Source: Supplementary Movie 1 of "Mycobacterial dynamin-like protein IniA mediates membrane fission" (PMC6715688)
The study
The authors examine IniA, a bacterial dynamin-like GTPase whose expression in mycobacteria is induced by tuberculosis drugs. They solve structures of the Mycobacterium smegmatis protein and test how it binds nucleotides and lipids and how it acts on membranes.

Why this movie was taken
It belongs to an in vitro test on supported membrane tubes (SMrTs), with no cells present. The narrow lipid tubes are made by buffer flow over a PEG-coated coverslip in a flow cell and contain a Texas red lipid (red). Purified wild-type IniA, labelled with Alexa Fluor 488 through a C-terminal ybbr tag (green), was flowed in at 30 µM and unbound protein was washed away. Buffer with 5 mM GTP and 5 mM MgCl2 was then pumped in. Confocal imaging at 37 °C; single panel with both colours overlaid, 40 frames. No clock or scale bar is visible in the frames seen, and the frame interval is not stated.

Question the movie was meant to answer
Where is IniA on the membrane tube in the presence of GTP, and does the tube change over time?

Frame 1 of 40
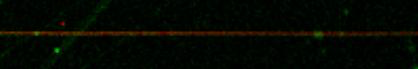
A single tube of lipid bilayer, cell-free, stands in here for the mycobacterial plasma membrane, with purified IniA as the only protein acting on it. Dynamin-family proteins typically have a GTPase head on a long helical stalk, with a region that binds lipid; in eukaryotic dynamin, assembly around a membrane neck coupled to GTP hydrolysis constricts and cuts it, whereas other relatives tether, fuse or reshape membranes. IniA's induction by cell-wall drugs suggests a role in envelope stress, probably at the membrane. The test is whether IniA, bound before GTP arrives, redistributes, and whether the tube narrows, breaks or stays whole once it has nucleotide to hydrolyse.

At the start the membrane is intact: the Texas red lipid forms one unbroken line across the field, without an obvious gap or a clearly constricted stretch. IniA is already on it, as a weak signal along much of the tube and a few brighter clusters, the strongest toward the right. These clusters could be local assemblies or merely aggregates; diffraction hides any ring or helix. Some IniA also sits off the tube, in a spot and an oblique streak, so not all binding is specific to this membrane. Whether GTP has reached the tube yet cannot be told from this frame.

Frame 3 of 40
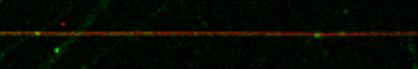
IniA has neither left the tube nor cut it so far: the Texas red lipid is still continuous, and the brighter IniA clusters sit where they were, including the strong one toward the right. Clusters that stay in place suggest assemblies, or aggregates, too large to diffuse freely along the bilayer, or ones pinned where the tube touches the glass. Their small brightness changes are within flicker.

The one new feature is on both sides of that strong cluster, where the lipid line looks thinner, redder and slightly displaced sideways in this latest frame only. True constriction would put less membrane into each length of tube and should dim the lipid signal, but here it is, if anything, brighter. The tube has therefore more likely shifted slightly, perhaps under flow, or the look comes partly from image compression. Whether IniA is beginning to act on the membrane there depends on whether this persists.

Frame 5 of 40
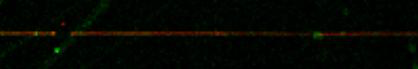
The membrane tube has been severed. Between one recorded frame and the next, a clean gap opened near the left end, between the small IniA cluster there and the point where the oblique streak crosses, and it then barely widened. The cut ends probably recoiled within a single frame interval and then stopped where the tube adheres to the glass. Both ends look slightly brighter in lipid and IniA, as if retracting membrane gathered there with its bound protein.

The cut site had no outstanding IniA cluster beforehand, so a bright cluster is not needed for a break; a scission-competent assembly could be small. GTP-driven fission fits, but flow or light damage could also snap a tube.

Left of the strong cluster, the earlier bright, displaced look has not lasted: Texas red there dims over successive frames. Less membrane per length suggests thinning, possibly constriction, though local defocus remains possible. Right of that cluster, the tube stays bright and intact.

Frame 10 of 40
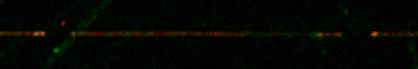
The membrane has been cut a second time, right of the strong IniA cluster, so the tube is now in three pieces. This break opened within one frame interval, at frame 6. It lies beside a faint IniA patch visible on the tube just beforehand, and the tip on that side keeps the IniA. On similar supported tubes, the dynamin relative Drp1 also cuts mostly at the edge of its scaffold, leaving the scaffold on one end (PMC6286342). Repeated cuts fit GTP-driven fission, though without a no-GTP control tension or light damage remains possible.

After each cut, one end stays put, probably pinned to the glass or held by protein, while the other retracts: quickly then slowly at the new break, where lipid gathers into a bright bulb. At the first gap, the left end held still until frame 7 and has since crept back toward the small IniA cluster.

Left of the strong cluster, Texas red has fallen to roughly a sixth of that on the middle of the tube, and almost to background right beside the cluster, while IniA there still holds about the same share of the tube's signal as at the start. Defocus should dim both labels, so membrane loss beneath retained protein suggests a constricted, IniA-coated stretch. Whether it is still continuous beside the cluster cannot be told.

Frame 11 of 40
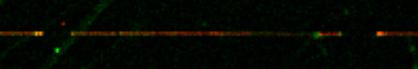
A third cut is beginning. In the stretch between the first gap and the dim region, a narrow notch has appeared in which lipid falls to less than half of that beside it, and IniA dips with it. No outstanding IniA cluster marked this site, so if IniA is making the cut, a small assembly must suffice.

The free ends are still retracting. The right bulb moves a step farther from its break, more than in the preceding few frames, while the opposite end, beside the strong IniA cluster, stays put, so that gap widens from one side only. The left tip keeps creeping toward the small IniA cluster. IniA signal travels with both tips, so bound protein can be carried along with membrane. This is probably passive relaxation of a stretched bilayer, slowed by drag and adhesion to the coverslip; IniA need only have made the cut, if it did.

The whole field brightens about one and a half times in this frame, off-tube IniA included, so only the extra brightening of the right bulb and the tube just behind it suggests lipid being gathered there. The dim stretch left of the strong cluster looks clearer mostly for the same reason: it still carries only about a quarter of the mid-tube lipid signal, so the thinning persists.

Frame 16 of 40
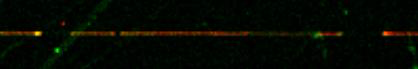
The third cut is complete, leaving four pieces. The notch seen at frame 11 is a clear lipid-free gap one frame later and then does not widen. Lipid and IniA are slightly raised on both of its edges, without an outstanding cluster, again allowing a small scission assembly.

This piece already had a free end from the first cut. If that relieved its tension, a stretch-driven snap becomes less likely, but adhesion could have kept tension locked in, and light damage is not excluded. The small gap suggests ends held close by the glass or bound protein.

At the left tip, two adjoining spots merge into one compact, IniA-rich bulb by frame 12, probably as retracting membrane meets the cluster, and then stop. The right bulb retracts ever more slowly. Its lipid and IniA both roughly double since frame 11 and in step with each other, as expected if the shortening tube carries its bound protein into the tip.

The strong IniA cluster stays put. The stretch beside it still has only about a quarter to a third of the mid-tube lipid signal but a near-normal share of IniA, which keeps an IniA-coated narrowing likelier than a focus difference.

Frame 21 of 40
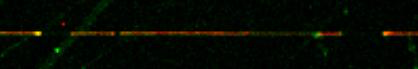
Cutting and retraction have paused: no new cut opens, no gap visibly widens or closes, and the membrane remains in four pieces. The right bulb, which had been slowing, now holds its position, so retraction has run its course, probably because the remaining tension is balanced by adhesion to the coverslip. The ends neither rejoin nor regrow, so these are lasting breaks.

IniA is not leaving. Along the pieces its signal is about a third higher than at frames 11 to 13, against roughly a seventh for lipid, and it also rises at the right tip and in the strong cluster, while the compact IniA spot off the tube stays level. IniA is therefore probably being retained or slowly added, although the source is unclear after washing and a slow focus change could contribute. More bound protein is evidently not enough to guarantee a cut. The remaining IniA may lack a scission-competent arrangement, or the cuts may have relaxed a tension they needed. The pause does not separate fission by IniA from tension or light damage.

The dim stretch beside the strong cluster persists, with a steady boundary against brighter membrane. Its normal share of IniA favours a protein scaffold holding a narrowed segment.

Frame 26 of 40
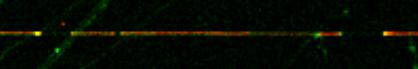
The membrane is still in four pieces and none of the three gaps has widened or closed, but IniA keeps building up on it. Through this interval its signal rises further along the pieces and at the right tip, where lipid stays level, so the tip really does become richer in IniA relative to membrane. The compact off-tube spot does not brighten, so a simple gain in overall brightness is not the cause. Slow binding of residual protein, or its redistribution, is the likely reason; freshly cut ends may favour it.

The timing is informative. All three cuts came early, when less IniA was bound, and none has followed as more arrived, so the amount of IniA is not what limits cutting now. Steadily accumulating light damage should keep producing breaks, so that explanation loses a little ground. An early burst would fit assemblies ready to act when GTP reached them, but also a stretched tube relieved by its cuts; for another dynamin relative, EHD1, few cuts per tube were put down to lost tension (PMC6281616). GTP exhaustion seems unlikely at millimolar supply.

The dim stretch beside the strong IniA cluster remains thin and is not progressing to scission.

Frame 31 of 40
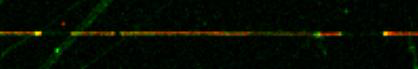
The cut membrane stays at rest: it is still in four pieces, with no new break and no movement of any tip. Open bilayer edges are energetically costly, so ends this stable have probably resealed into closed caps, although the caps themselves cannot be resolved.

IniA continues to accumulate rather than leave. Along the pieces it is now nearly twice its level just after the last cut, with lipid up only about a fifth, and the right tip keeps gaining IniA relative to lipid. In eukaryotic dynamin, GTP hydrolysis often loosens the coat and releases protein after fission, whereas Drp1 scaffolds frequently stay on the cut ends (PMC6286342). This IniA behaves more like the second case: it is not cycling off on balance, and rebinding or inactive assemblies could both explain that.

The stretch beside the strong cluster is poor in lipid but not in IniA, which keeps its usual share of the tube's protein. That argues against a focus difference and for a narrower, protein-coated tube. Its lipid has crept up since its low point, relative to the neighbouring membrane too, so lipid is probably flowing back in and the narrowing partly relaxing, which suggests the stretch is still connected.

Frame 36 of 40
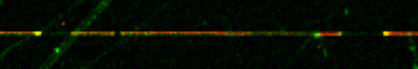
The system remains at rest: the membrane is still in four pieces, every tip holds its place, and IniA stays bound. Within this interval IniA on the pieces barely changes, so its earlier accumulation has slowed. The strong IniA cluster flickers, but averaged over frames it is well above its level at the start, so it has gained protein over the movie.

The steady pattern shows how membrane is distributed around that cluster. Texas red is dim on its left and abruptly bright on its right, in a short piece with relatively little IniA whose lipid is now about twice its starting level. In a freely connected fluid tube, lipid should flow until the radius evens out. A lasting step therefore suggests that the cluster, or adhesion beneath it, blocks that flow, or that a scaffold holds the left side narrow. Lipids diffuse freely through dynamin and EHD1 scaffolds (PMC6281616), which would favour a held radius over a simple barrier, if IniA behaves alike. Focus is an unlikely cause, since IniA shows no such deficit on the left.

A very faint IniA trace has developed along the line of the wider gaps. It was hardly there just after the cuts, so it is probably new binding to residue on the glass, or to lipid too sparse to see, more than protein left behind.

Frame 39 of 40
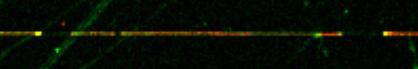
The membrane stays at rest to the end of this view: still four pieces, with no new cut, no tip moving and no gap closing. IniA is at its highest: along the pieces it is a little over twice its starting level, against about 1.4 times for lipid, and the left and right tips and the strong cluster remain bright. The lipid-poor stretch beside that cluster has recovered to about 0.4 of the neighbouring lipid signal but keeps its step.

The movie thus shows IniA on the tube throughout, and a tube cut three times early and then stable while IniA keeps accumulating. That fits membrane fission by IniA, probably powered by GTP hydrolysis, with small assemblies acting where they happened to be competent. The cuts may have stopped because tension was relieved or because the later IniA is inactive. No constricted neck was resolved before a cut, and the one stretch that visibly thinned was never seen to part. Tubes given GTP without IniA, IniA without GTP, or a GTPase-dead mutant would be needed to assign the cuts to its enzymatic activity.

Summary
In this cell-free system, a tube of fluid lipid bilayer stands in for a cell membrane, and purified IniA is the only protein added. Dynamin relatives typically use GTP to drive shape changes in the membranes they bind. Times are frame numbers because the interval is unknown. At frame 1 the tube is continuous, with weak IniA along much of it and a few brighter clusters. At frame 4 the membrane is severed near the left end, and at frame 6 again right of the strongest cluster. A third break begins as a notch at frame 11 and is clear by frame 12, leaving four pieces. The freed ends retract unevenly: the right tip gathers lipid and IniA into a bulb and stops by about frame 17, probably through relaxation against adhesion. Meanwhile a stretch beside the strong cluster loses most of its lipid signal by frames 9 to 10 but keeps its share of IniA, then partly recovers. After frame 12 no new cut appears and no gap closes, while IniA on the membrane rises to a little over twice its starting level.

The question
The movie answers this partly. IniA's location is fairly clear: it lies along the tube, weakly in most places and strongly in clusters (frame 1), then stays on the pieces and two tips after cutting and accumulates there (frames 16 to 39). Clusters and any coat are too small to resolve as rings or helices. The tube clearly changes: it is cut three times (frames 4, 6 and 11 to 12), then remains in four pieces. This fits IniA-driven, GTP-dependent fission. The cause is not settled, because GTP arrival is not marked, no constricted neck is resolved before a cut, and this movie has no control. Flow, tension or light damage could also break a tube.

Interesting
First, cuts did not coincide with the brightest cluster, which stayed put throughout; the second bordered a fainter IniA patch. Small assemblies, or their edges as for Drp1 (PMC6286342), may be the active sites and large clusters inactive or aggregated. Moderately sure of the pattern, unsure of the meaning; single-molecule counting at cut sites, with a GTPase-dead mutant, would test it.

Second, the stretch beside the strong cluster falls to about a sixth of the mid-tube lipid signal by frames 9 to 10, recovers to about 0.4 by frame 39, and keeps its share of IniA throughout. On diffraction-limited tubes, less lipid signal means less membrane (PMC6281616), so an IniA-coated narrowing that partly relaxes is likely. Moderate confidence, since focus should dim both labels; calibrated lipid intensity, photobleaching across the edges and electron microscopy would help.

Third, cutting stopped early although IniA kept accumulating, so the amount of bound protein is not what limits fission. Released tension may have removed a requirement, as proposed for EHD1 (PMC6281616), or the later IniA may be inactive. I am confident of the pause, fairly confident of the accumulation because lipid rises much less and a compact off-tube spot does not rise, though slow focus drift may add to it, and unsure of the cause. Tubes held at set tension in optical tweezers, and photobleaching recovery of IniA at tips, would distinguish these.

